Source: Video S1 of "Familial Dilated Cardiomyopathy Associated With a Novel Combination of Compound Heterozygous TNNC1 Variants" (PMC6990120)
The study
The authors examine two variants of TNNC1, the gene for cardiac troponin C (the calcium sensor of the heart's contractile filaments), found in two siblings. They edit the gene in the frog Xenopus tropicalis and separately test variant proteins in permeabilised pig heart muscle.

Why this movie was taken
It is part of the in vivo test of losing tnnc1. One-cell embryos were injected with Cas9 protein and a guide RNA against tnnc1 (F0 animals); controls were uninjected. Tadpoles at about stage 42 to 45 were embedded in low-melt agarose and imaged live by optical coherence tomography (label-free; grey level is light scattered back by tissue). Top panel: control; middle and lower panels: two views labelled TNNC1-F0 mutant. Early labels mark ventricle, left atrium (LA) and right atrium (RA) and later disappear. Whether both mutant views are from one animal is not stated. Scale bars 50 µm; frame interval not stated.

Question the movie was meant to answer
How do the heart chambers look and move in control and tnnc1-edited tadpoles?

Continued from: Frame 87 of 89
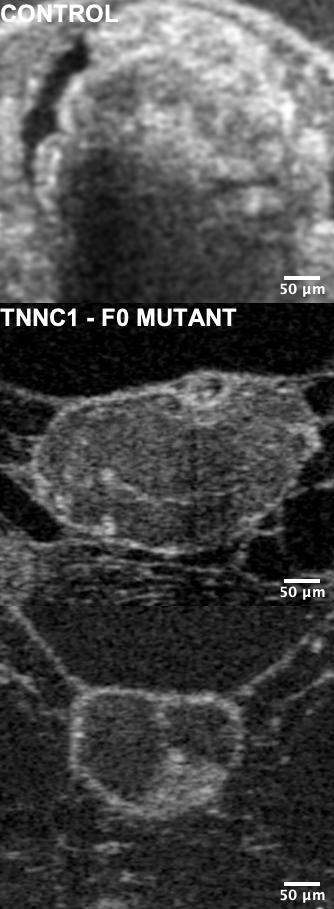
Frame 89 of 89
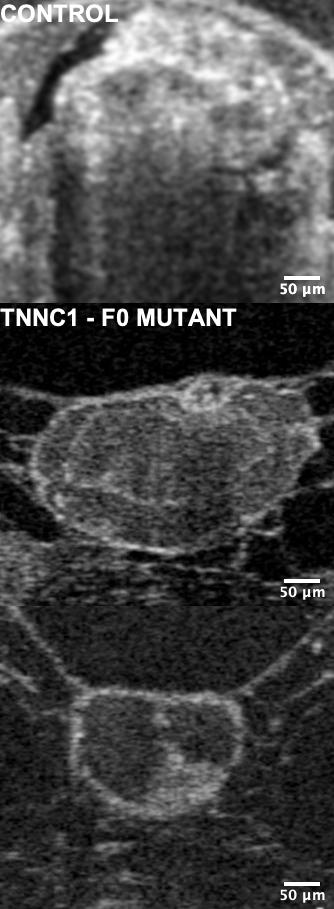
The control ventricle carries on with its fourth contraction, as calcium presumably binds troponin C and new cross-bridges shorten the wall. Its far lobe rounds up first, lifting from a reopening cleft while the bright spot moves outward by about 30 µm. The fluid gap then reaches further over the top. The likely atrial lobe presses back against the body wall and closes the crescent's lower end, fitting atrial refilling. Some dark blood spaces remain, so emptying has only started. The same handover came about 26 frames earlier, so the control shows a coordinated beat.

The edited ventricle begins to relax from its fourth small excursion: its inner line sinks by more than 10 µm, the roof flattens and the bright points fade. The line then joins a fuller inner contour. If that is endocardium, the thin bright rim I called the wall may be only its outer surface. The edited atria show no chamber shortening. The edited ventricle therefore moves rhythmically but without effective pumping, which fits a heart with little working troponin C.

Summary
In the control, the atria top up a relaxed ventricle, which then contracts as calcium binds troponin C and myosin pulls on actin. This chemistry is known from other work; the movie shows only wall and fluid movement. The control ventricle fills over frames 1–5, contracts over about 6–23, refills over 24–32, contracts over 33–49, refills over 50–58, contracts over 59–75, refills over 77–84 and is contracting a fourth time from about 86. The cycle is about 26 frames, with slow emptying and fast refilling; without a frame interval, heart rate is unknown. Its deep margin travels about 90 µm each beat. Dark pockets, probably blood spaces between trabeculae, open during filling and vanish in the compact state. A neighbouring lobe, probably atrial, peels off the body wall just before each contraction. The edited ventricle stays a broad, thin-rimmed sac about 390 µm across, but it is not motionless. About every 25 frames (peaks near 11, 36, 61 and 86) its inner line lifts by about 20 µm, its roof bulges by about 7 µm and one end draws in by about 5 µm; it then rests. Its outlined area does not shrink. The edited atria keep their outline to within a few micrometres.

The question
The movie answers largely. The control ventricle looks thick and trabeculated and beats strongly: compare its filled shape (frames 31 and 58) with its compact shape (23 and 49). The edited ventricle looks enlarged, thin-rimmed and without clear trabeculae, and it makes only a small rhythmic movement without visible ejection (compare frames 11 and 61, lifted, with 23 and 49, at rest). The edited atria are thin-walled, with a partial septum and bright, perhaps pooled, material, and show no effective emptying. This fits severely weakened, rather than fully absent, contractile force. Frogs lacking another sarcomere protein, cardiac myosin myh6, also have dilated, thin-walled hearts without trabeculae, and partial knockdown leaves faint twitching too weak to circulate blood (PMC2786259). The control atria are too shadowed for a firm comparison. Planes may differ, animal number is unstated, and the movie shows neither editing efficiency nor rescue, so it cannot prove that tnnc1 loss is the cause.

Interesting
First, an inner contour lies inside the edited ventricle's rim (clearest at frames 65 and 89). It may be endocardium separated from thin muscle by matrix or fluid, as in myh6-mutant frogs, where the space around a constricted endocardium is expanded (PMC2786259), or muscle inside pericardium. Confidence is low to moderate; endocardial and myocardial reporters or histology would decide.

Second, the edited ventricle keeps its own rhythm. Its 25-frame cycle differs from the control's 26, and frames at matching phases are not copies, so a looped clip is unlikely. The rhythm suggests that a pacemaker still drives the heart and that mosaic cells with working troponin C twitch; pulsation passed on from other tissue is the alternative. Confidence in the movement is high, in its cause moderate to low. Calcium imaging and cell-by-cell genotyping would help. The edited atrial roof may also shift by about 2 µm every 33 frames or so. If real, this different rhythm means the two mutant views cannot be matched frame by frame.

Third, bright material stays beside the edited right atrium throughout. Its fine grain persists from frame to frame, whereas the dark chamber contents show no lasting pattern, so it is nearly stationary: stalled or clotted blood, or solid tissue near the valve region. Confidence is low; labelled red cells and Doppler OCT would test it.

